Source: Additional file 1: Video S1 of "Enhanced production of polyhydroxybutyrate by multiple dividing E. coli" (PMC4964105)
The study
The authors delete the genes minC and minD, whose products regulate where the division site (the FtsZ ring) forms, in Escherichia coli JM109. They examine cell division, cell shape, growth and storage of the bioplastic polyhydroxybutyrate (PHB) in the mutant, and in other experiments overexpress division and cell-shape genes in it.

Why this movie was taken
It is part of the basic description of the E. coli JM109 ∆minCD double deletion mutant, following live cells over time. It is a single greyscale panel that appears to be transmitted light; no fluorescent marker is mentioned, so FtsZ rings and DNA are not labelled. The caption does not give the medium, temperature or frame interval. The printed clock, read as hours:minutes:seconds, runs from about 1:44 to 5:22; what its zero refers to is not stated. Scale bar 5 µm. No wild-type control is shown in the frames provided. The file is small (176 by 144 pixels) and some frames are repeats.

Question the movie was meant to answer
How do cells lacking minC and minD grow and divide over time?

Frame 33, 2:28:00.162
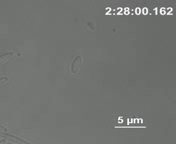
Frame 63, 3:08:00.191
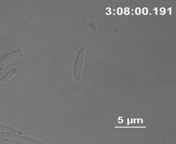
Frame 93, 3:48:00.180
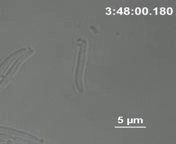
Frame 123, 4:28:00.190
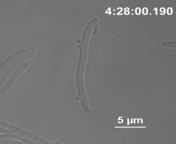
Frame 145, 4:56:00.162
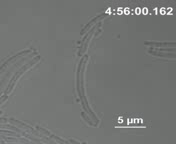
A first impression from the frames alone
Polar divisions come in runs: two at one pole, then two at the other, before any internal septum. Seen: the upper pole tapers at about 3:04-3:08, forms a knob by 3:16-3:24 that sits at its side by 3:30, then forms a second knob by 3:36 that joins it by 3:48. The lower pole stays smooth through this and then forms one body by about 4:00 and another by 4:20. No internal septum is resolved in this time. Known: min mutants have FtsZ-accessible poles and make minicells, and Min loss alone does not predict which pole acts first. Inference: one pole may retain or quickly rebuild its ring after each minicell, about 20 min apart, before activity shifts to the other pole. This could reflect pole age, leftover division proteins, or nucleoid distance from each pole. With four events, two-then-two can easily arise by chance.

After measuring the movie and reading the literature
Two minicells from one end, then the other
In the one cell that could be followed, a bacterium lacking its division-site regulator pinched off two tiny buds from one end and then two from the other, but four events cannot show a rule, and repeat budding from one end and a bias between ends are already published.

The claim needs many cells, labelled rings and DNA, and known pole ages. None is available: one cell, four events, no label, no other movie. Only the order of events can be judged; its cause is untested.

A cell without MinC and MinD cannot keep its division ring away from its ends, so it pinches off small DNA-free minicells there. The first reader saw these come twice from the upper end of the central cell and then twice from the lower.

The pixels support that for all four resolved events in this one cell. A body forms at the upper tip and is beside it by 3:30; a second appears at 3:36 and is beside it by about 3:48. The lower end stays smooth until just before 4:00, then makes a body that moves aside at 4:04 and another that separates at about 4:24-4:30. A blob test follows three of the four well; the first upper body is separated in only four distinct frames and rests mainly on sight. A lower interior constriction is visible by 4:36, only minutes after the last release. Repeats at one end took about 18-26 min, but the change of ends about 15 min, so there is no pause between bouts. Between 4:09 and 4:24 the upper tip passes through old debris, where a third upper minicell could be hidden.

The order carries little information. With ends chosen at random, two-then-two appears one time in eight, and at most one switch half the time. Neighbours do not help: each shows one usable end, one apparent minicell was a free particle, and one dot stayed at a tip for about 100 min without a second body being resolved, which speaks, weakly, against general rapid repeats.

The paper says of this movie that rings form randomly and simultaneously, with minicells at polar sites, and gives no order, times or ends; Figs 1, 2 and 4 and both documents add no time course. The biology is published. In min-null E. coli, 204 successive division pairs were classed by old pole, new pole or interior, and models with equivalent sites fit them. Elsewhere 69-78% of ΔminC minicells came from the old pole. In Bacillus min mutants, two to four minicells in a row were attributed to a ring apparatus that is not taken apart, with an E. coli precedent cited.

The observation is real but ordinary: one draw, most likely from stochastic site choice, with a published alternative mechanism. What is left as new is one cell's timetable.

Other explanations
Mechanisms (with the 70% above they sum to about 100%):
1) Leftover or quickly rebuilt ring at the pole just used, about 17%. For: a repeat at each of 2 poles; B. subtilis min mutants make 2-4 minicells in a row, attributed to a divisome not taken apart, with an E. coli ftsZ84 min precedent cited (PMC2844427); polar Z-rings persist in B. subtilis minD (PMC7078482). Against: no ring label; the change of pole (15 min) was not slower than the repeats (18-26 min); the long-lived lower-left dot.
2) Old-pole bias, about 8%: 69-78% of E. coli ΔminC minicells come from the old pole (PMC6147132). Against: pole ages unknown; fixed bias makes two-then-two less likely (0.09 or 0.06).
3) Nucleoid position decides which gap is free, about 5%: untestable without a DNA label.
Questions about the observation itself:
4) A third upper minicell hidden at 4:09-4:24, about 10%; it would break the order. No extra released body is seen at frames 120-131.
5) Debris or compression artefact, <3%: nothing lay in front of either pole, and the bodies persist over many distinct frames, U1 the least securely.

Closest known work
Nearest: PMC4121188 (opened), E. coli minB- time-lapse: 204 successive division pairs classed as polar (old or new pole) or non-polar, with intervals and models. Same: order of successive divisions in min-null E. coli. Differs: population statistics, poor medium at 30 °C, another strain. The old/new-pole figures of its Table 3 were missing in the text available, so its same-pole rate is unknown to me.
PMC6147132 (opened), E. coli ΔminC time-lapse: 69-78% of minicells from the old pole; example colony with 5 from old poles and 1 from a new pole. Differs: no runs described in the passages read.
PMC2844427 (opened), B. subtilis: 2-4 minicells in a row; cites consecutive minicelling in E. coli (Yu and Margolin 2000, not opened). Differs: still images, other organism.
PMC7078482 (opened), B. subtilis minD: persistent polar Z-rings. Differs: organism.
Left as new: only the particular order and times in one cell, which is an anecdote, not a finding.

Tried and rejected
Neighbours as replicates: only one usable pole each, and one nearby dot predates contact. Blob score as sole proof: also marks bare poles, misses most of U1. Debris darkness to find a hidden third minicell: 114-157 while isolated, no clean measure after overlap. Automated length: mask breaks in places. Fixed pole bias as the cause of two-then-two: makes it less likely, not more.

